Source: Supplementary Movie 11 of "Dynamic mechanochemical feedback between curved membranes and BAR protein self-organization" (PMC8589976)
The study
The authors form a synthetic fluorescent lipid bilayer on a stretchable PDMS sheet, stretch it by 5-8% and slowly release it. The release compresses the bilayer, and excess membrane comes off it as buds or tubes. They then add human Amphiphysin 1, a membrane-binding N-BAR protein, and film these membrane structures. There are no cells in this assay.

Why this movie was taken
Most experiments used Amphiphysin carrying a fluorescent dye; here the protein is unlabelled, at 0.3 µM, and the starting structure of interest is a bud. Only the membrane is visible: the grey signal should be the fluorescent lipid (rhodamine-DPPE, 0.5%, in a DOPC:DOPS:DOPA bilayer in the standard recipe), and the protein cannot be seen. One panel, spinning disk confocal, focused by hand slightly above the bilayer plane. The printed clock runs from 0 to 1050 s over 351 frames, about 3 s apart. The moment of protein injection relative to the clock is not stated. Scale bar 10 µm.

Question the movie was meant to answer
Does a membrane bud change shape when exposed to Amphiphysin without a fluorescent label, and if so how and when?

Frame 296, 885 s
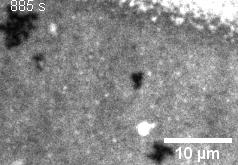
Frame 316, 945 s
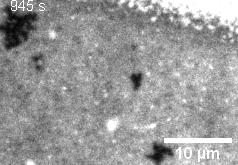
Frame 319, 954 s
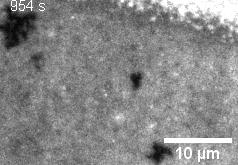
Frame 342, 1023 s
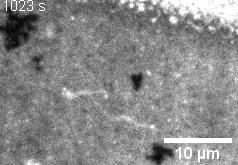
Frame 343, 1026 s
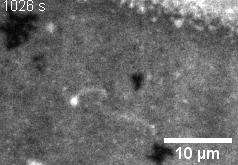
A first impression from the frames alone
Tube growth starts slowly, speeds up, then stays roughly constant and does not scale with length. Seen: by-eye projected distances from body centre to attachment are about 1.4 µm at 870 s, 1.6 at 885, 2.9 at 900, 6 at 930, 8 at 960, 12 at 990, 14 at 1020 and 16.5 at 1050. The rate rises from roughly 0.01-0.02 µm/s to about 0.1 µm/s around 885-900 s and then stays near that on average while the tube lengthens several-fold. Inference: insertion of protein and lipid all along the tube would give growth proportional to length. A constant rate fits a localised growth site (tube base or tube-body junction) or a supply limit. The early acceleration fits nucleation of a coat on the neck. Caveat: height and bends are not measured, so single-interval speeds are unreliable.

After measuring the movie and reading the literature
Membrane tube lengthens steadily; cause not shown
One membrane bud exposed to an unlabelled membrane-bending protein grew a tube at about 0.1 micrometre per second on average, but this single wobbling trace cannot show where the tube grows, and a faster tube in a sister movie sped up as it lengthened.

First, what is untested: nothing in this assay shows where lipid or protein enters the tube. There are no bleach marks, no z-stack, no visible protein, and one bud.

That bud does broadly what the reader saw. A small nub on its right side, present in frame 1, marks where it joins the sheet. For almost 15 minutes the body stays put. Between 882 and 900 s it leaves, dragging out a tube whose far end stays fixed. Body-to-anchor distance reaches 16.4 µm by 1047 s, averaging 0.09 µm/s projected or 0.10 µm/s along the traced tube. The body shrinks meanwhile.

The finer claims are weaker. I found no rise of 0.01-0.02 µm/s before onset: the slope over 840-882 s is indistinguishable from zero, after a nub emergence of two or three pixels. The later rate is constant only on average: 0.10, 0.15 and 0.04 µm/s in successive 55 s windows, although the last 30 s reads 0.11 again and a curved fit hardly improves on a line, so a true late slowdown is not established either. A line beats an exponential over the full run, but the exponential wins for the contour between 900 and 1000 s. The body swings on a flexible tether and leaves focus, leaving about ten independent points or fewer.

The inference also fails on logic. The body probably supplies the lipid, which must then enter the tube at an end whatever the coat is doing (inference; area estimate). Linear against exponential growth therefore cannot tell coat addition at one end from addition along the length.

Of 2 sister buds, neither prefers a line over its whole trace. Movie 9's tube grows at 0.19, 0.43 and 1.0 µm/s before the body vanishes, then slows. Movie 10 starts slowly and then runs steadily at about 0.075 µm/s, partly in the reader's favour. Time since injection is confounded with length in both. In sampled frames of the no-protein movie no tube was seen growing from a bud.

The paper already reports neck elongation with unlabelled protein, vesicle consumption and elongation rates obtained from straight-line fits, names bulk diffusion as the slow step, and expected late acceleration. Supplementary Fig. 4 was not available. What remains is one rate at 0.3 µM: ordinary within this paper, low interest.

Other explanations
1. Localised addition site or end-limited supply as the rate-setting step (the reader's idea), about 15%. For: line beats exponential over the whole run; late Movie 10 is steady. Against: reversed for contour 900-1000 s; Movie 9 accelerates. A line would also arise from drainage, and lipid drawn from the body must enter at an end whatever the coat does, so the test does not separate these.
2. Membrane-area or volume drainage as a contributor, about 30% (overlaps the best explanation). For: the body must lose roughly 2-4 µm³ (saturated diameters); the authors say shrinkage needs volume exchange. Against: not measured.
3. Growth proportional to length, about 10% for this movie. For: the 900-1000 s contour and Movie 9. Against: whole-run fit. Movie 9 could equally reflect rising protein after injection at 19 s, or the late instability the authors mention in review.
4. Projection, focus and tether wobble cause the rate changes over 10-30 s (likely, e.g. 945-957 s), but cannot make a 16 µm displacement.
5. The abrupt onset is release of a body stuck to the sheet, with slow growth hidden beneath it, about 30%. For: frame-to-frame motion about 0.1 µm before onset, larger after. Not excluded.

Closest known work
PMC8589976 (opened; the source, and the only paper opened). Same: bud neck elongation, rates from linear fits, body consumption, unlabelled control. Left as new: a growth-law comparison on 3 buds, which is inconclusive, and one rate at 0.3 µM unlabelled protein, about 90-100 nm/s, a little above the paper's 20-75 nm/s band. PMC4750063 (abstract only): simulated tubulation by banana-shaped rods; no bud-neck elongation rate seen. PMC4614383 (abstract only): cooperative assembly of amphiphysin2/BIN1 on tubes; no growth kinetics seen. Four searches returned no abstract testing linear against exponential growth of BAR tubes.

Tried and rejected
Read the dip at 948-954 s (frames 317-319) first as a tracking failure; the dim body is really there, so it is defocus and projection. Frame 351 re-read by hand; contours at 313 and 319 discarded. Exponential-plus-offset, saturating and power-law fits all collapse to nearly a line, exponent 0.9-1.0. A late slowdown claimed in my first draft is withdrawn as a firm finding because the last 30 s and the quadratic fits do not clearly support it. Total-intensity budget not used: body saturated, display brightness drops around 1023-1029 s. First loader script failed on a missing module.

